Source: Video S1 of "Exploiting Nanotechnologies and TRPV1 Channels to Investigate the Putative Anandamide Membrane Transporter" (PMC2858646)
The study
The authors ask how the endocannabinoid anandamide enters cells. They use TRPV1, a calcium-permeable channel with an intracellular anandamide binding site, as a sensor of entry, and compare free anandamide with anandamide packed in nanoparticles.

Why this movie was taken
It is the free-anandamide recording (1 µM, no uptake inhibitor). Living, unstained HEK-293 cells overexpressing human TRPV1 (label "HEK hTRPV1"), in medium without serum (label "NO Serum"), at about 24°C, were filmed by transmission digital holographic microscopy (532 nm laser). Colours are false colours coding light phase, i.e. optical path length, which depends on both thickness and refractive index; they are not a calcium signal. No colour key or scale bar is visible in the two frames seen. Single panel. The printed clock runs from 3 to 976 s. The label "1uM ANANDAMIDE" is absent from the first frame and present in the last; the exact time of addition is not known from these frames.

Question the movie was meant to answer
Does the surface topology of TRPV1-expressing cells change after anandamide is added, and if so how and when?

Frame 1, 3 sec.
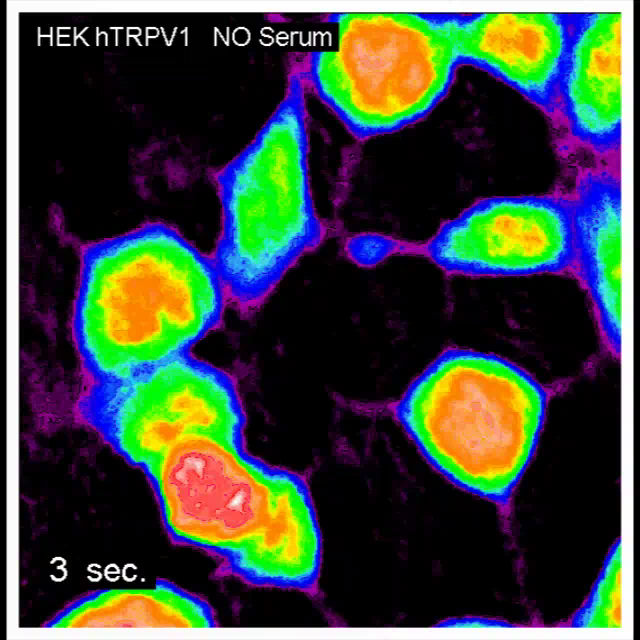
These HEK-293 cells carry human TRPV1, a cation channel that is expected to be mostly closed at 24 °C and neutral pH, since heat opens it only above about 43 °C. Anandamide, a lipid, is generally held to act at a site on the channel's intracellular side, so opening is read here as a sign that the lipid has entered. Later structural work suggests that the pocket may be reached from outside (reviewed in PMC4265754), so that reading is an assumption. Once open, TRPV1 lets in calcium and sodium. The experiment asks whether that influx goes on to reshape the cell, probably through calcium's effects on cortical actin and through water following ions. Leaving out serum removes albumin, which would otherwise bind free anandamide.

The cells now appear to be at rest, with no anandamide label yet. They are attached and polygonal, and thin processes at their corners anchor them to the substrate or reach toward neighbours; one process carries a small swelling. Optical path rises smoothly from thin margins to the central cell body, where the nucleus probably lies, and outlines are smooth, without obvious blebs. The cells already differ: some are flatter and elongated, while one in a touching chain has the longest path, perhaps because it is rounding up or overlaps its neighbour. Each cell therefore needs to be compared with its own baseline. One frame cannot show whether these shapes are stable.

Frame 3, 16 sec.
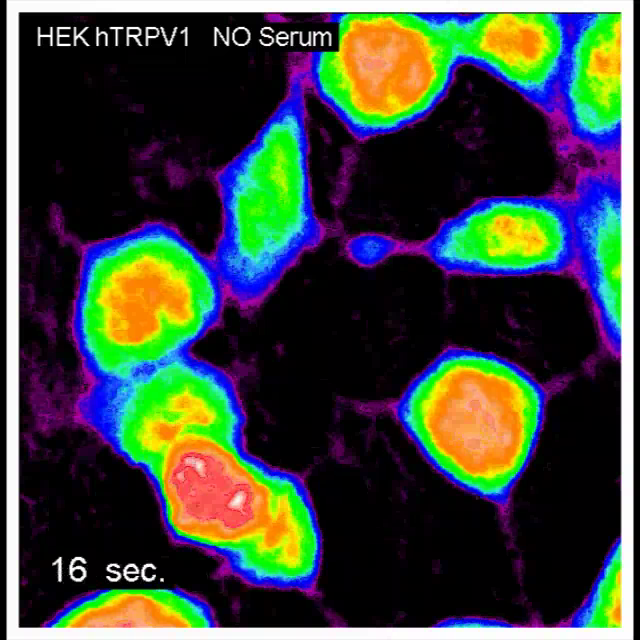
The cells hold their resting shape over these 13 seconds, before any anandamide label appears. Margins, corner processes, the swelling on one process and the contacts within the chain all stay in place, and no cell blebs, rounds up or retracts. The cortex and adhesions are therefore balanced on this timescale, and there is no sign of the swelling or contraction that a large ion influx might cause. That fits TRPV1 being mostly closed, although shape alone cannot show the channel's state.

Inside the cell with the longest optical path, the small peaks shift slightly. Organelles moving in the cytoplasm could do this, but phase noise crossing a step in the false-colour scale could too, so I would not call it a response. This cell keeps its outline, so if it is rounding up, it is doing so too slowly to show here. The interval gives a short baseline, but it cannot rule out slow drift over minutes.

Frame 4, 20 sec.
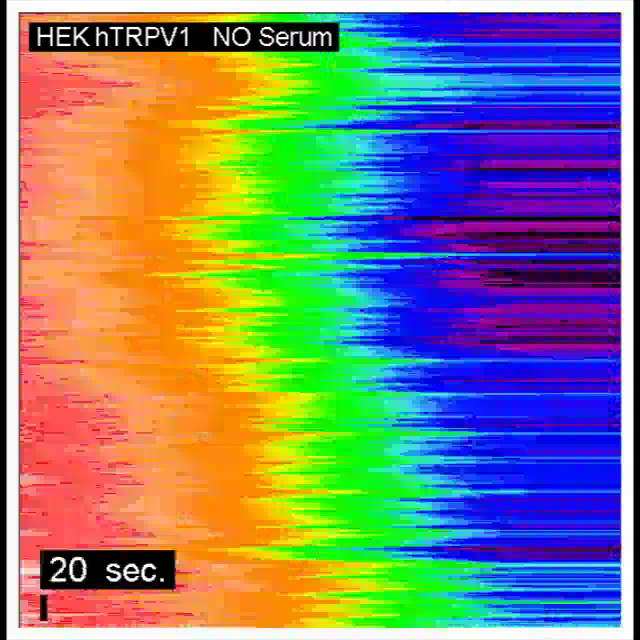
The cells' state cannot be read at 20 s: phase reconstruction failed across the whole field, so the streaks and the smooth gradient say nothing about cell shape. Attached cells could not all dissolve into parallel bands within four seconds, and a TRPV1 response would follow cell outlines rather than erase them.

Something probably disturbed the light path or the medium. Pipetting anandamide into the dish is a plausible cause, since it would move the liquid and shake the interference pattern, but the anandamide label is still absent, so a vibration or refocusing is also possible. If this is the addition, the lipid still has to mix through the medium and cross the membrane before it can reach TRPV1's intracellular site. Pipetting could also bring brief shear or cooling, so any early change would not by itself point to TRPV1. The last usable baseline is 16 s.

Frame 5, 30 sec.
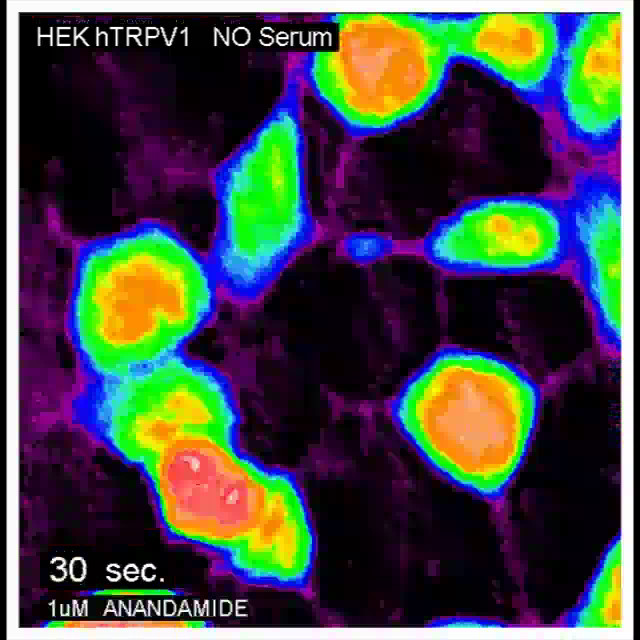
The cells now have anandamide around them, but they show no clear shape response yet. They reappear at 30 s still attached and polygonal, with their corner processes, the swelling on one process and the touching chain described at baseline all still present. The lost image at 20 s was therefore a passing disturbance that left the cells in place. The anandamide label appears after it, which strengthens the case that it was the addition and places that between 16 and 30 s.

Anandamide is probably still mixing and partitioning into the plasma membrane, from which it must reach TRPV1's intracellular side. Some channels may already be open: calcium can rise within seconds, while cortical actin and cell volume usually change more slowly. Smooth outlines without blebs therefore do not show that TRPV1 is closed. Small differences in optical path are uncertain across the failed reconstruction, so later changes in outline or attachment will be stronger evidence.

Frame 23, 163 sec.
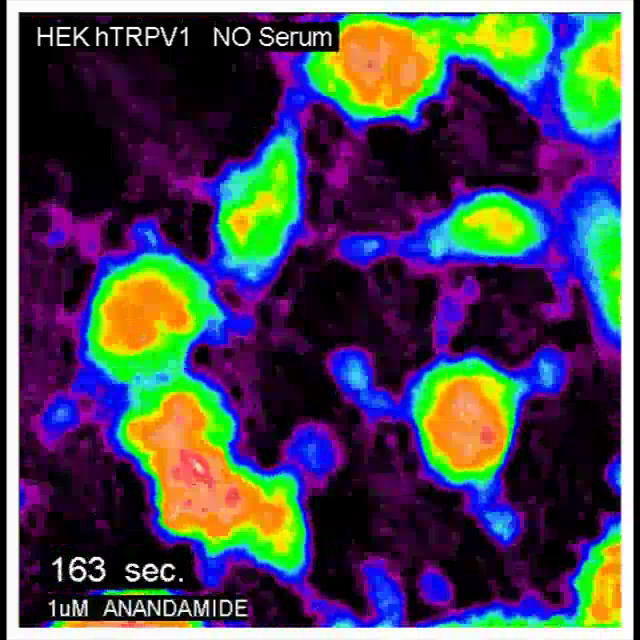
The cells have begun a shape response, first in their processes and then in their bodies. The earliest sign is local: at 46 s a compact swelling gathers on the process between the isolated cell and the chain, where only a faint, diffuse patch lay before. Elsewhere the polygonal outlines hold until about 96 s. From about 100 s beads appear at the isolated cell's corners as well, and by 163 s rounded swellings sit along processes and at corners of several cells. The isolated cell loses its angular corners and about a fifth of its area, the elongated cell shortens by roughly a tenth, and margins in the chain become scalloped. A passing phase disturbance at 50-63 s hides small changes in height.

The widespread response thus starts over a minute after the probable addition, which argues against direct pipetting shear, though shear is harder to exclude for the first swelling. Anandamide has probably opened TRPV1, letting in calcium and sodium. Calcium could drive actomyosin contraction and loosen membrane from cortex, pulling bodies inward while cytoplasm pools in the processes. Ions and water would affect thin processes first because of their high surface-to-volume ratio. Beading alone cannot separate osmotic swelling from cytoskeletal collapse, and this movie contains no inhibitor or TRPV1-free control, so the link to the channel remains an inference.

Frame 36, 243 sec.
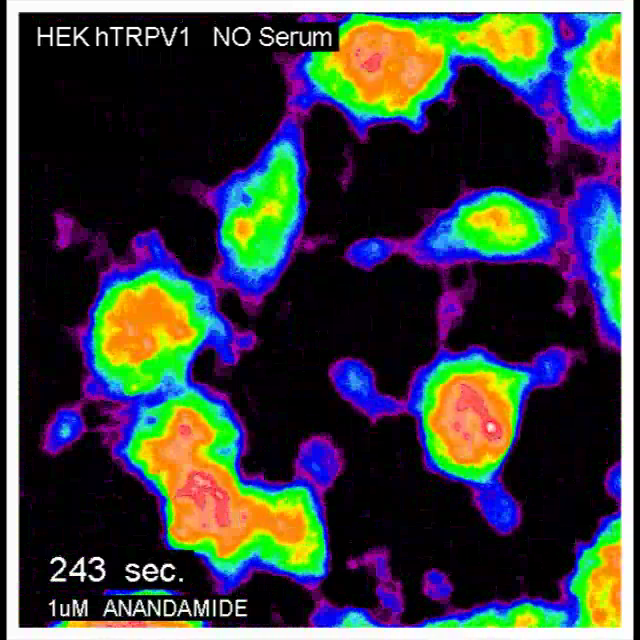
The cells' early retraction has slowed, and material now seems to be gathering in the cell bodies. Between 163 and 243 s the isolated cell hardly loses any more of its thick area, and the swellings on the processes stay in place without enlarging. The contact between the round cell and its neighbour in the chain becomes thinner. Optical path meanwhile rises in the middle of the isolated cell, where the densest area grows severalfold, and less strongly in the chain and in a larger neighbour.

Optical path largely follows dry mass per unit area, so this probably reflects cytoplasm or organelles drawn inward by contraction; water entry alone would add little. The stalled swellings weaken the idea of continuing osmotic swelling in the processes. Some necks and a process below the chain grow faint, but the phase background falls over the same interval and hides thin cytoplasm, so this need not mean that they are severed. The falling background cannot explain the rise in the bodies. Calcium entering through TRPV1 could drive this contraction, though the movie does not measure it.

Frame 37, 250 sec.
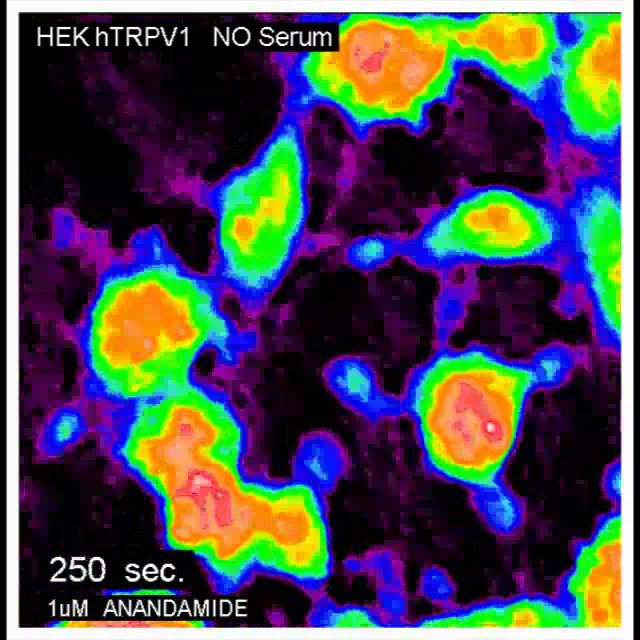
The cells hold the partly contracted shape they had reached by 243 s, with no new response in these seven seconds. Every cell body keeps its outline, the rounded swellings keep their positions, and the thick centres of the isolated cell and the chain keep nearly the same pattern. The processes and swellings look thicker, but the empty substrate between cells gained optical path at the same moment, so this is mainly a shift in the phase reference rather than water entry or regrowth.

That shift also shows that the thin processes survive: the swellings still connect to their cells by continuous necks, and the process below the chain is visible again, although it is thinner and more beaded than at 163 s.

Cytoplasm thus probably still links the swellings to the cell bodies, which fits contraction with tethers left attached better than severing. Whether TRPV1 remains open cannot be judged from this stable shape.

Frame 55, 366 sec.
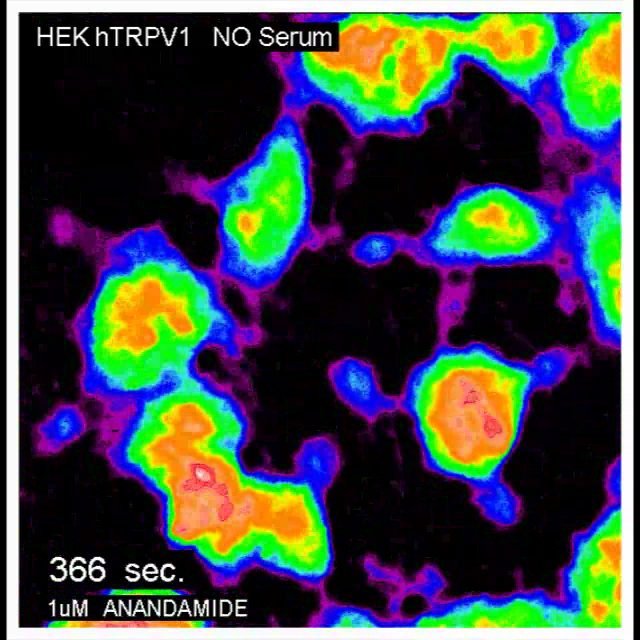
The cells' contraction has stalled, and some cells now spread thin cytoplasm outward again. Shapes hold until about 290 s; by 308 s the round cell in the chain is broadening a low lobe on its free side, and its thick centre shrinks into an irregular patch. The large neighbour beyond the elongated cell grows a similar low skirt along its free margin. The elongated cell more modestly loses central path. The phase background has fallen, which could dim centres and swellings, but it would narrow margins, so their widening is real.

Cytoplasm is probably moving from centre to edge, as if cortical tension were relaxing; TRPV1's known calcium-dependent desensitisation (PMC4738735) could contribute. Water entry pushing out weakly anchored membrane is an alternative.

The large neighbour also develops small low-path patches inside its thick centre, starting as a faint spot at about 290-303 s and clear by 328 s, perhaps watery vacuoles or displaced organelles. The isolated cell covers slightly more area than at 243 s under a similar background, while its densest central material declines. The swellings remain tethered without returning to the cell bodies, so recovery is partial at most.

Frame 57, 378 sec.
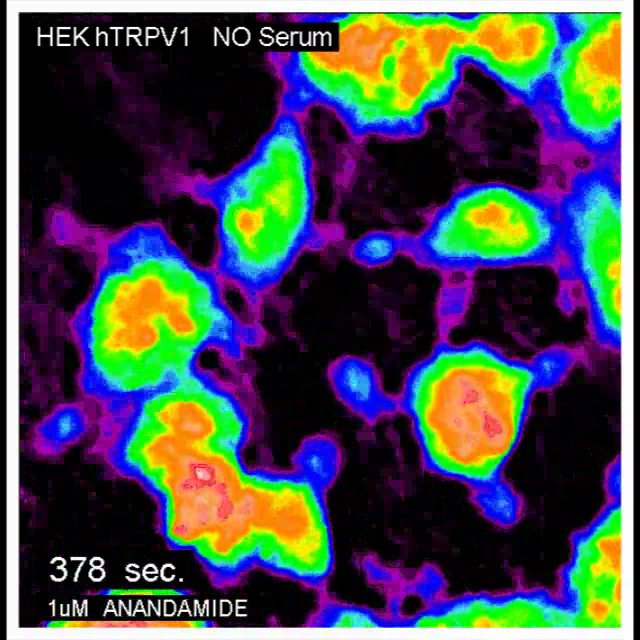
The cells hold their partly relaxed shape over these 12 seconds, with no new contraction, blebbing or detachment. The round cell in the chain keeps both its irregular thick centre and its broad thin margin. The isolated cell keeps its outline, and the swellings neither enlarge clearly nor return to their cell bodies. The low-path patches in the large neighbour also persist, so they are a lasting rearrangement inside that cell, though whether they are vacuoles remains unknown.

Thin margins and processes look fuller at 378 s, but the cell-free substrate gains optical path at the same time, so this is mostly a phase-reference shift and not evidence of renewed spreading or water entry.

Cortical tension, adhesion and cell volume are probably changing only slowly now. That would fit TRPV1 having partly desensitised, but also continued ion entry offset by pumps, and the movie cannot separate these without a calcium or current measurement.

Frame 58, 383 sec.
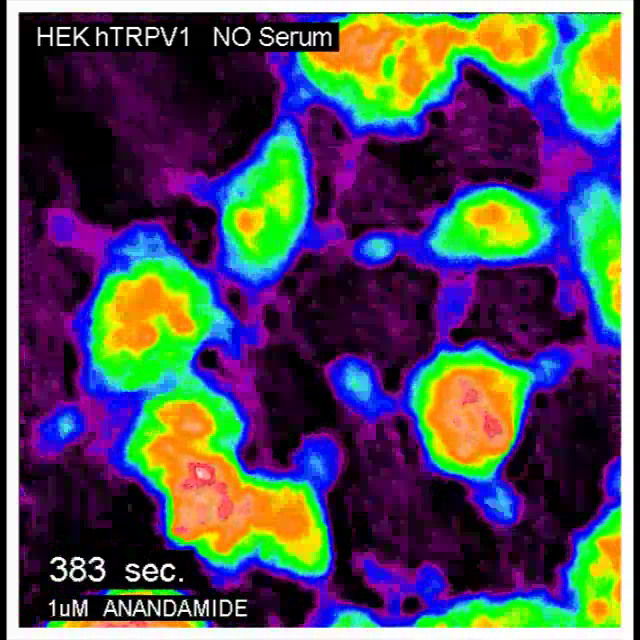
The cells keep the partly relaxed shape they had at 378 s, with no new contraction, spreading or blebbing in these five seconds. Cell outlines, the thick centres and the tethered swellings all stay in place, so cortical tension and adhesion are probably changing too slowly to show here. The thin strands look thicker, but cell-free substrate gains optical path at the same time, so this is again a phase-reference shift rather than water entry or regrowth.

The higher reference makes low, thin cytoplasm easier to see. A thin strand runs from the cell I have called isolated to the neighbour above it, so that cell is separate in its body but apparently still tethered. Such strands are probably remnants of adhesion or contact left as the bodies pulled in, and they could guide respreading. Whether TRPV1 is still conducting cannot be read from this stable shape.

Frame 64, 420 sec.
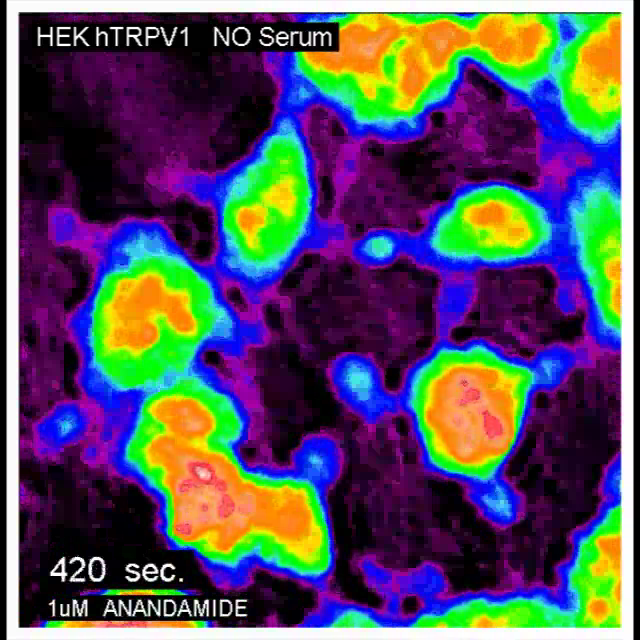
The cells stay in their partly relaxed, tethered state over these 37 seconds, while some material inside them shifts slowly. Bodies neither contract nor spread clearly, no blebs or detachments appear, and the swellings stay attached. The small swelling beside the elongated cell looks slightly rounder and more compact, but it is not returning to a cell body.

In the round cell of the chain, the notch in the thick centre deepens gradually, leaving a horseshoe-shaped ridge, and the thick patch in the upper part of its neighbour becomes more distinct. These patterns persist when the phase background rises again at 420 s, so organelles and cytoplasm are probably rearranging around the nucleus. Small changes in cell height could look the same.

Cortical tension and adhesion therefore seem nearly balanced, with no sign of a second wave of contraction. Anandamide is presumably still present, so TRPV1 desensitisation or compensating ion pumps could explain the plateau, but shape cannot tell which.

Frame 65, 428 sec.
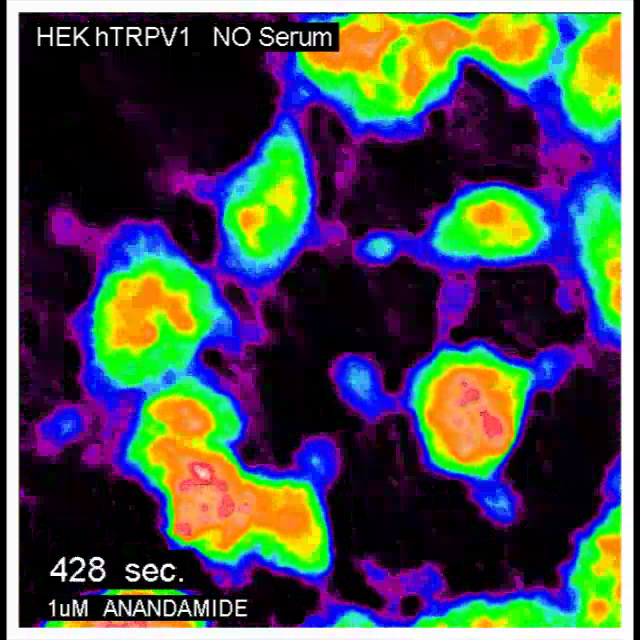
The cells keep their partly relaxed, tethered shape over these eight seconds, so cortical tension, adhesion and volume are changing too slowly to show. Cell bodies hold their outlines and the swellings stay where they were. The thin strands around the elongated cell and between its neighbours look weaker, but the cell-free substrate loses optical path at the same moment, so this is a drop in the phase reference rather than retraction or water loss.

The horseshoe-shaped ridge in the round cell of the chain, and the two separate thick patches in the elongated cell, survive this drop as they survived the earlier rise. They therefore belong to the cells, probably as organelles and dense cytoplasm settled around the nucleus, although local cell height could contribute. The plateau continues with anandamide presumably still present, and it still cannot distinguish desensitised TRPV1 from open channels whose ion entry is balanced by pumps.

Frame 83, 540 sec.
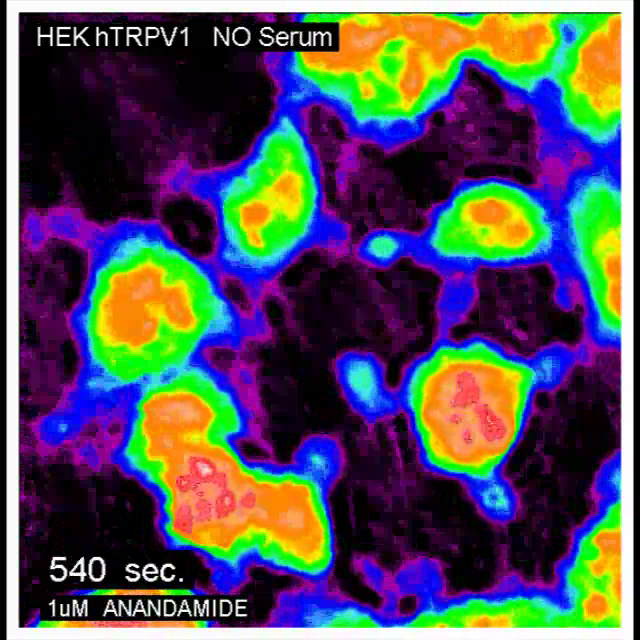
The cells slowly regain some of the spread and thickness they lost, now about 500 s after the probable addition. Cell-free substrate rises with them, which exaggerates the change. Yet by 496 s, with the substrate no higher than it was at 420 s, the isolated cell covers about 6% more area at mid-height and the round cell about 13% more, and dense material in the isolated cell's centre has roughly doubled. No body rounds up, blebs or detaches, and the swellings stay tethered.

The clearest new spreading comes from the cell beyond the chain's far end, which extends a low, thin sheet toward the chain from about 450 s; it keeps advancing to 540 s. The round cell's margin beside the chain contact also broadens between 466 and 483 s, and its faint link to the nearby swelling becomes a continuous bridge. Cytoplasm probably re-enters low margins as cortical tension relaxes and adhesion is rebuilt; water entry could help widen outlines, but would not by itself make centres optically denser.

The horseshoe ridge and the elongated cell's two thick patches persist and become more pronounced, probably as organelles gather near the nucleus. This slow, patchy behaviour fits partial recovery, but does not show whether TRPV1 has desensitised.

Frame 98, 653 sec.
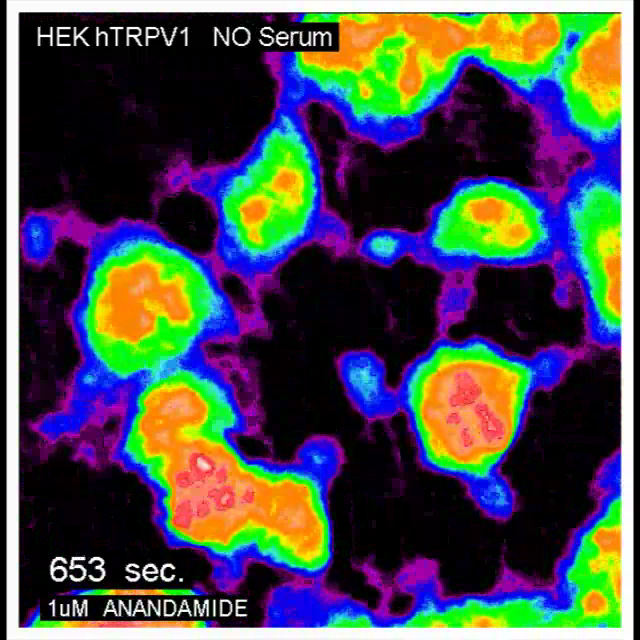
The cells' slow re-expansion levels off, but one thin process beads late. On the round cell's free side, the strand leading away from the chain carries only a low, diffuse patch at 540 s. Between about 560 and 606 s this gathers into a rounded swelling, which persists to 653 s. Cell-free substrate loses optical path after about 606 s, so the phase reference cannot explain it. Cytoplasm has probably pooled locally as the process's cortex or microtubules yielded, although material could also have slid along the strand. Some processes are therefore still remodelling about ten minutes after the probable addition.

The older swelling below this cell flattens, and the bridge to it looks thin and ragged by 653 s. The falling reference hides low cytoplasm there, so the bridge's thinning is uncertain. The thin sheet beside the chain's far end survives the same fall, so that spreading is real.

Cell bodies neither round up nor detach, and the horseshoe ridge persists. This looks like local instability in processes rather than a second whole-cell contraction, and TRPV1's current activity remains unknown.

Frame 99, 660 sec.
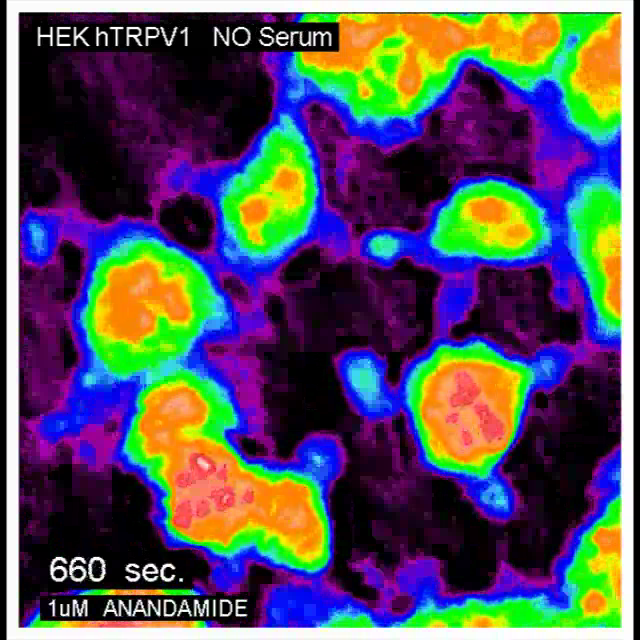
The cells keep their partly relaxed, tethered shape over these seven seconds, with no new contraction, spreading or blebbing. Thin margins and strands look fuller, including the strand from the isolated cell to the oval neighbour. Cell-free substrate gains optical path at the same time, so this is mainly a phase-reference rise rather than water entry or regrowth.

The higher reference shows the bridge from the round cell to its older swelling as a broad, continuous band. Low cytoplasm there had dropped below the visible range, and the process still links the two.

The late swelling on the round cell's free side stays in place and tethered, so cytoplasm pooled there is neither draining back nor visibly growing. The horseshoe ridge and the thick centres of the other cells also hold. Cortical tension and adhesion are probably near balance, whatever TRPV1's current activity.

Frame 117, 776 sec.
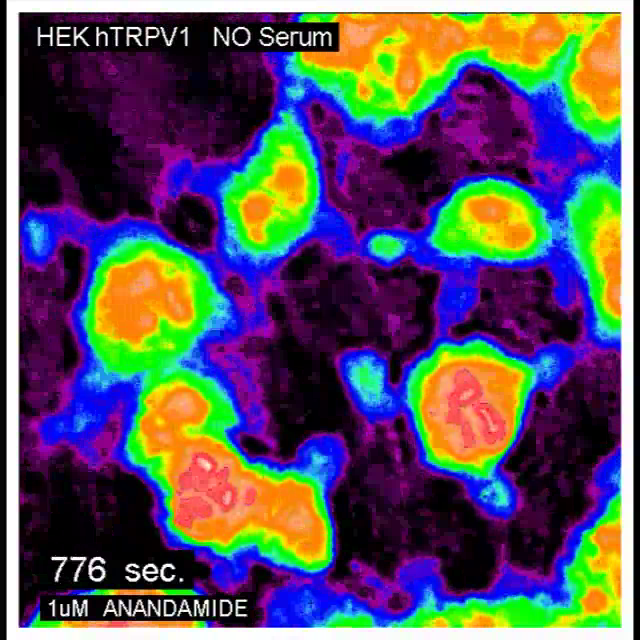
The cells stay in their partly relaxed, tethered plateau, while dense material slowly rearranges inside some of them. Over nearly two minutes no body rounds up, blebs, spreads clearly or detaches. The old and late swellings neither drain back nor clearly grow, so the late beading has not spread along the other processes.

The elongated cell gives the clearest internal change: its upper thick patch enlarges from about 736 s while its outline holds. In the isolated cell, scattered thick spots join into elongated ridges by 753 s. Both changes are under way while the cell-free substrate is still lower than at 660 s, so the phase reference cannot fully explain them, although its rise by 776 s exaggerates them. Organelles or dense cytoplasm are probably regrouping near the nucleus; a slight local rise in cell height is also possible.

Cortical tension and adhesion thus seem to hold the outlines while the interior remains mobile. Over twelve minutes after the probable addition, full recovery is absent, and TRPV1's activity remains unknown.

